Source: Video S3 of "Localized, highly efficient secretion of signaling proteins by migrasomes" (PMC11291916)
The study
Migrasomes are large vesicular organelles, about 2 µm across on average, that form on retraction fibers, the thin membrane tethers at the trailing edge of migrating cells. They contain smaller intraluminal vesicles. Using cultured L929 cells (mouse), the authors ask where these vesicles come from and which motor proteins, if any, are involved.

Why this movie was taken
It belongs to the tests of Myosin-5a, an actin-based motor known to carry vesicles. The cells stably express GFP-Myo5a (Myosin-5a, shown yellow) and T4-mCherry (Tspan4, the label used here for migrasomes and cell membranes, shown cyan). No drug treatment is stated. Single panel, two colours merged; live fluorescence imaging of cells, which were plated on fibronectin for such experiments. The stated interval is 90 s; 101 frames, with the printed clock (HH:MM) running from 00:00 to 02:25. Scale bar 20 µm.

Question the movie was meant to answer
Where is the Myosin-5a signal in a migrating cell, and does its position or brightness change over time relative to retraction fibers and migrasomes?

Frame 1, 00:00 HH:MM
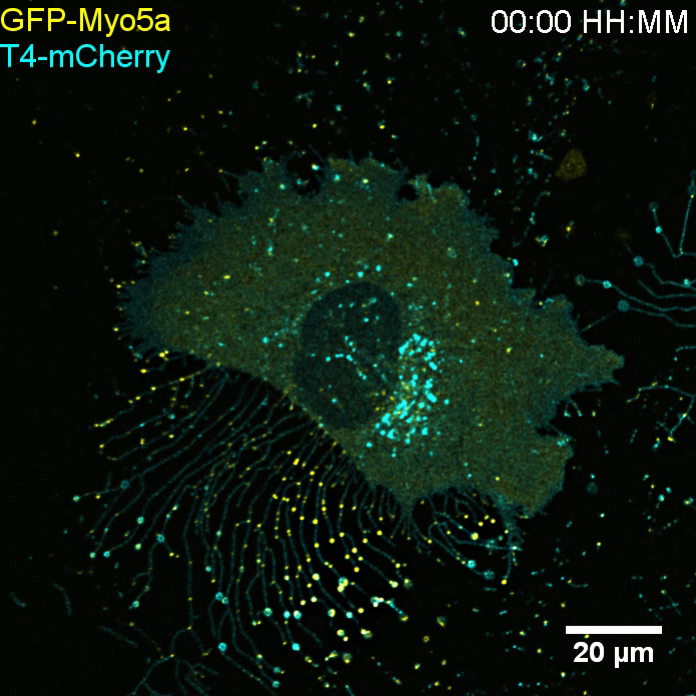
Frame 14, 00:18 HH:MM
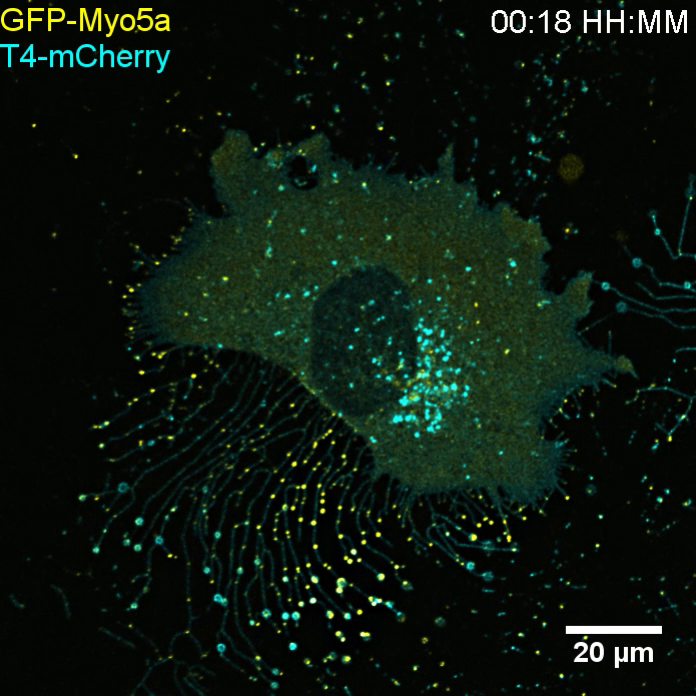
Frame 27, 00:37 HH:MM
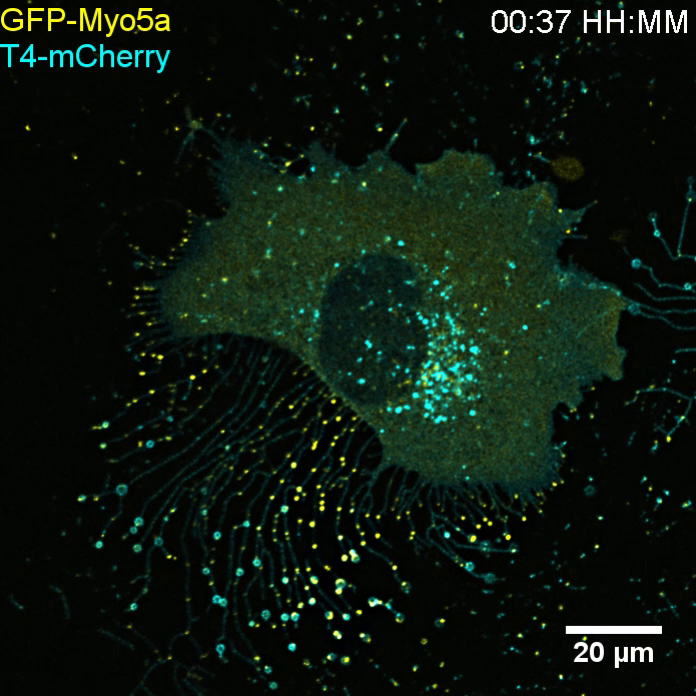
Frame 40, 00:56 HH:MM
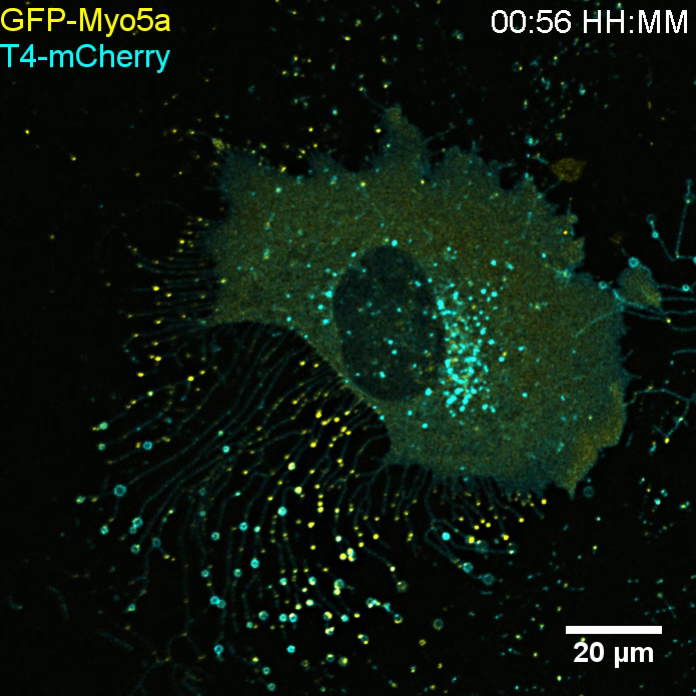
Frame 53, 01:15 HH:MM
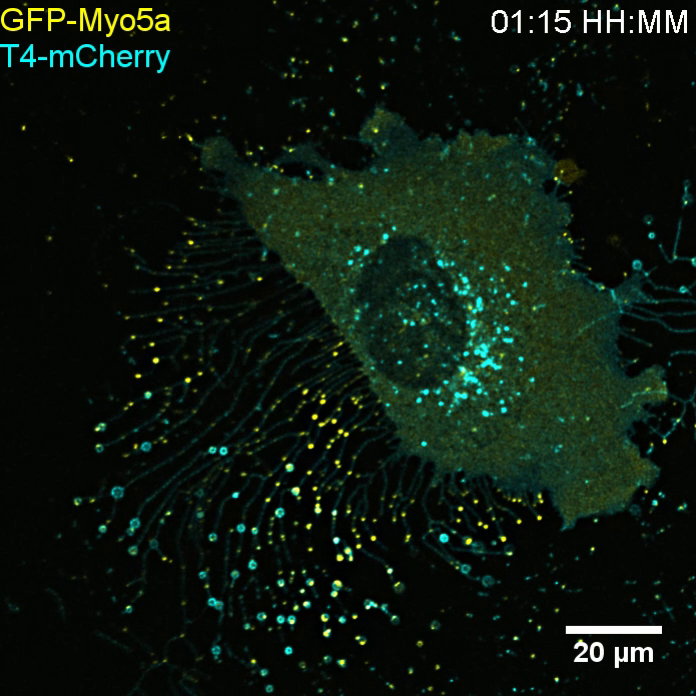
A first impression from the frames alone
Myosin-5a spots park on fiber tips long before the same spots swell into Tspan4-rich migrasomes. Frames: dots on short lateral protrusions at 00:00 ride inward, some merge, and most stop by about 00:45. The same column then gains Tspan4 from about 01:26 and stands as rounded migrasomes by 02:25. The earlier count found Myosin-5a at 68% of newly filled sites about 15 min beforehand, against 23% of random fiber positions. Established: Tspan4 recruitment supports migrasome growth, and small fiber puncta can precede Tspan4. Inference: Myosin-5a, or cargo held with it, marks or helps prepare a growth site while the edge is still a protrusion tip. A shared adhesion could produce the same order without any causal role.

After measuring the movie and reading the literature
Myosin-5a dots often precede migrasomes in one cell
In one filmed cell, about 80% of 51 sites where a migrasome (a large vesicle on a trailing membrane thread) formed already held a dot of the motor protein Myosin-5a a quarter of an hour earlier, an order of events the authors already report without these numbers.

The tests that would decide cause, namely site counts without Myosin-5a, an adhesion marker, a filler control and a second cell, cannot be run with these files. What follows is one cell.

A cell moving away leaves thin membrane threads, and migrasomes swell on some of them. The first reader noticed Myosin-5a dots occupying spots that later became migrasomes. I separated the colours, removed a 3.8 um field drift, and followed final migrasomes back in time.

The order is there, with limits. Of 51 new sites, 80% held Myosin-5a a quarter of an hour before Tspan4 half-rise, against 19% of nearby fiber positions. In the named column this was 10 of 10. But Tspan4 was already above threshold at 47% of the 51 sites by then, and the strict order held in 39%, rising to 55% at half an hour. With a fitted Tspan4 onset, 7 of 10 column sites show a Myosin-5a lead of 21-110 min; 3 of 10 show none, on tracks that probably hop between dots. The median lead of 49 min (47 sites) is thus approximate. Looking forward, about a third of Myosin-5a spots became migrasomes, but so did displaced control points that my tracker pulled onto neighbours, so prediction is unproven.

Kymographs show dots carried in with the retracting edge at about 0.2 um/min and lines converging. Stops are staggered from about 55 to 90 min, not by 45, and at least one large dot sits inward of the fiber's tip.

The causal half is not supported. Migrasomes are still seen in Myosin-5a knockout cells, with fewer internal vesicles, although I found no count of them. Myosin-5a level does not predict final Tspan4. The motor domain alone is enriched in migrasomes while the tail alone is absent. The best reading, partly inference, is that Myosin-5a gathers in rear protrusions and is left behind at places some of which later recruit Tspan4. A shared integrin or PI(4,5)P2 site and a general swelling effect remain untested here.

The source paper already says that 'in many cases, migrasomes grew around' Myosin-5a puncta, and Fig. 3d prints the unmerged channels. What is left is an estimate of lead and conversion and the inward ride, from one cell. Video S4 shows parked clusters again, but no other movie opened could test the order. Counting migrasome number, place and timing in the existing knockout cells would be the next step.

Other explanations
The first two can both hold together with the best explanation, so these are not exclusive shares.
1. A shared upstream site (integrin alpha5, PI(4,5)P2, Rab35) holds Myosin-5a and later Tspan4. For: such puncta precede Tspan4 in other cells. Against: dots move micrometres before parking. No adhesion marker here. About 40%.
2. General swelling effect: anything filling a small swelling appears before Tspan4, as in the two-stage model. For: gives the order without specificity. Against: dots are much brighter than the cell body (by eye; stated by the authors). Untested without a filler control. About 15% as the sole cause.
3. Myosin-5a or its cargo prepares the site (reader's inference). For: enrichment and lead. Against: knockout cells still make migrasomes; most spots do not convert; no dose relation. About 10%.
4. Thresholds and display scaling hide early Tspan4. For: 47% of sites already above 20 at 14.5 min, and 3 of 10 column sites show no fitted lead, so the length of the lead is uncertain. Against: at 29 min 76% are below 20 while 78% hold Myosin-5a. As full explanation of the order, about 10%.
5. Field drift fakes the inward ride: rejected, drift is outward and was removed.

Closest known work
Nearest: PMC11291916 (opened; the source). Same movie, same order, same site claim, with separate channels in Fig. 3d. Left as new: only a lead and conversion estimate, and the inward ride along the lateral edge, from one cell.
PMC5674152 (opened): integrin puncta appear on fibers first and become Tspan4-positive migrasomes. Same order, different marker.
PMC10397319 (opened): PI(4,5)P2 probe and integrin alpha5 precede Tspan4; Rab35 puncta grow into migrasomes. Same pre-marking, no Myosin-5a.
PMC9950420 (opened): Tspan4-poor swellings first, Tspan4 later. A general account of the order.
PMC8456781, PMC5077179 (search abstracts only, not opened): Myosin-X at filopodia tips; a lead by analogy.

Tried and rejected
Drift as the cause of inward motion: rejected. Forward-tracked prediction: real spots 29-35%, displaced control 28-35%, so this test did not separate them; the tracker snaps to neighbours, and I rely on the static look-back instead. The forward fiber control (6-12%) may be affected too. Distal-stub loss against Tspan4 onset: inconsistent, several traces contaminated. Fitted onsets: 3 of 10 column sites show no Myosin-5a lead. GFP loss as Tspan4 rises: none on average (median ratio 1.10, n=31). Dose relation: none (rho 0.04, 51 sites). Myosin-5a-free migrasomes: not established either way. S5 order test: uninformative, local Tspan4 contrast at Myosin-5a spots already 27 at frame 1 and 28 at frame 30.

